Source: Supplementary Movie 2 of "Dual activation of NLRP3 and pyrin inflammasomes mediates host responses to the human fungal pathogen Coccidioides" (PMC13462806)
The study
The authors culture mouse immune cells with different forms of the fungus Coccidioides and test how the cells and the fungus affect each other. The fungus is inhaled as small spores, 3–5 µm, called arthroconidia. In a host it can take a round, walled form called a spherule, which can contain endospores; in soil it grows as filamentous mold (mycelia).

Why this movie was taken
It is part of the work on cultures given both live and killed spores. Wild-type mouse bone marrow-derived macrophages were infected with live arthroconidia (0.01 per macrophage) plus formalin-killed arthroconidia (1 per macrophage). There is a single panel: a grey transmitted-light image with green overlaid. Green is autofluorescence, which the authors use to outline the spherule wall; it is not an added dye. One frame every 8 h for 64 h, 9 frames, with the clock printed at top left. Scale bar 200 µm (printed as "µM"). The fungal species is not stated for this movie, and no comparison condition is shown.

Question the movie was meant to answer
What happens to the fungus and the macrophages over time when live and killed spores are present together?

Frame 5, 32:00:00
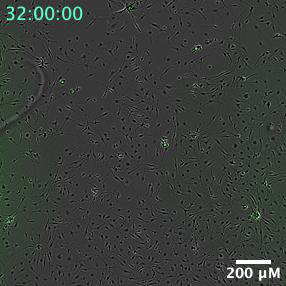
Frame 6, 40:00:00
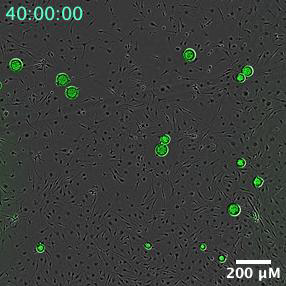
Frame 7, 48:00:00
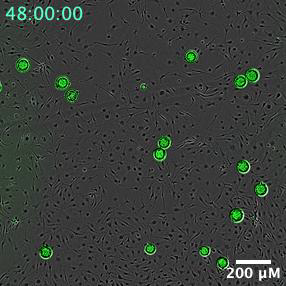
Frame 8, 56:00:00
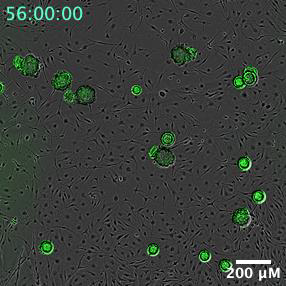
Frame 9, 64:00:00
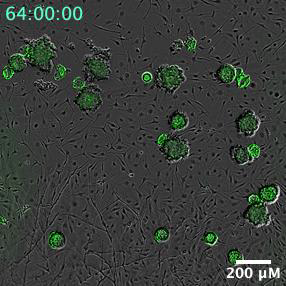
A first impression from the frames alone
Macrophages gather early around sites with no visible fungus but not around freshly released endospores. From 8 to 32 h macrophages formed tight rosettes, one with radially arranged spindle cells. At 56–64 h large masses of probable endospores are exposed, yet neighbouring macrophages remain spread with no comparable rosette or radial alignment, apart from a few processes. Endospores are of a size that macrophages can take up in other work, so a response was plausible. Inference: the macrophages may be desensitised by killed spores, the released matrix may mask wall ligands, the fungus may suppress attraction, or 8 h is too short. Cells beneath the dark balls cannot be seen.

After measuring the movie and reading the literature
Macrophage indifference to released spores is not testable here
Early macrophage clumps are real, but 4 of 7 carried fungus-like green light and most were partly there at the start, and a burst fungal ball would hide a clump of that size, so the movie cannot show that macrophages ignore released spores.

The tests this claim most needs cannot be run: following single macrophages, looking beneath the fungal balls, and comparing cultures with and without killed spores. What can be checked is whether the two scenes, early clumps and late indifference, are a fair comparison. They are not.

The early clumps are real. After drift correction, four clearly tighten from 0 to 32 h. But 6 of 7 followed were already among the brightest 5% of places at 0 h, and 4 of 7 carry clear local green at some time up to 32 h. The central clump is replaced by two spherules at 40 h. So 'no visible fungus' fails for most. The link should not be overstated: only 1 of 7 clumps yields a spherule within 25 µm, and 11 of 14 bright spots at 32 h have none that close. Radially arranged cells stand out at one clump at one time.

Late on, no crowd is seen. Cell density beside opened objects is 699 per square millimetre against 767 at random places at 56 h (6 objects), and 717 against 804 at 64 h (8 objects); both lie within chance. Neighbouring cells do not point at the balls.

The positive control weakens that negative. Clump cores hold about 1,140-1,244 cells per square millimetre. Cover the same clumps with a disc as large as a ball, and the excess vanishes in all six comparisons. Paste one real clump against every ball's rim, and the count still stays within chance; three per ball are needed to approach the limit. The eye might catch a bright clump at a rim, and none is seen, so rim clumps are probably rare. Packing against or under the ball is unknown. Exposure lasts at most 16 h.

The best reading is ordinary: some macrophage groups meet small spores early, and the later test is nearly blind. Phagocytosed arthroconidia appear in the paper's electron micrographs, and an independent study found developing spherules tending to be intracellular on day 1 and extracellular on day 2 (PMC13251436). What forms the clumps is untested. Desensitisation, masking and suppression are also untested. General indifference fits poorly with IL-1beta release after rupture and with stronger macrophage and neutrophil signal inside ruptured spherules in mouse lung (Fig. 7G), though that is a different setting.

The paper appears to show this field in Fig. 5A under another dose and time label, but in the parts examined never measures gathering in culture. The endospore movie has no bursts. Labelled macrophages, minutes-scale sampling and confocal sections would decide.

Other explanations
1. Too little time (about 60% as a contributing cause). FOR: opened balls first appear at 56 h and the movie ends at 64 h, so exposure is under 8 h to at most 16 h. AGAINST: A strengthened within the first 8 h.
2. Real failure to gather, by desensitisation, masking or suppression (about 10%). FOR: opened objects have slightly fewer neighbours than random places, not significant; no alignment. AGAINST: post-burst cultures release IL-1beta (Fig. 5B), and in mouse lung F4/80 and neutrophil signal is higher inside ruptured than intact spherules (Fig. 7G). No mechanism is tested.
3. Clumps are aggregates or debris unrelated to fungus (about 40% for C, E, G). FOR: present at 0 h, no spherule nearby through 48 h. AGAINST: no comparable interior clump in uninfected cells to 20 h.
4. Display or compression artefact: unlikely for A and B, which persist after registration; the left-edge green glow makes D and E less secure.

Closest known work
Nearest: PMC13251436 (opened, passages): live imaging of macrophages with Coccidioides arthroconidia; uptake promotes spherules, tending to be intracellular at day 1 and extracellular at day 2. Same: early close association, later free spherules. Differs: no killed spores; states that macrophage-endospore interaction remains to be explored.
PMC4466529 (opened, passages): single human neutrophils respond to endospores by serum-dependent chemotaxis over about 1-2 cell diameters and phagocytose them. Differs: neutrophils.
PMC6091969 (opened, passages): tight, lasting macrophage clusters round Aspergillus spores in zebrafish. Same kind of clump; different fungus and host.
PMC8155295 (not opened, search abstract): lipid-rich layer shed by spherules; a lead for masking only.
PMC13462806 (source, opened). Left as new: nothing established; the rim-level negative is new only as a weak observation in one field.

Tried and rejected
Radial alignment by structure tensor: not a general clump property. Density by distance for all fungal objects: 804-855 /mm2 nearest v about 650-790 farther at 40-64 h, similar before and after bursting; dark rims may count as cells, so not used as evidence of gathering. Open v intact split: intact higher at 56 h (845 v 699), close to the chance limits, not claimed. Spherule prediction over 15 sites, p 0.0002-0.0016 at 16-32 h and 0.0000 at 8 h, was inflated by doublets; after merging only 24 h (resting on B) and 32 h remain. Dark-spot counts were not checked by hand. The first run of the positive control returned nothing and was rerun.

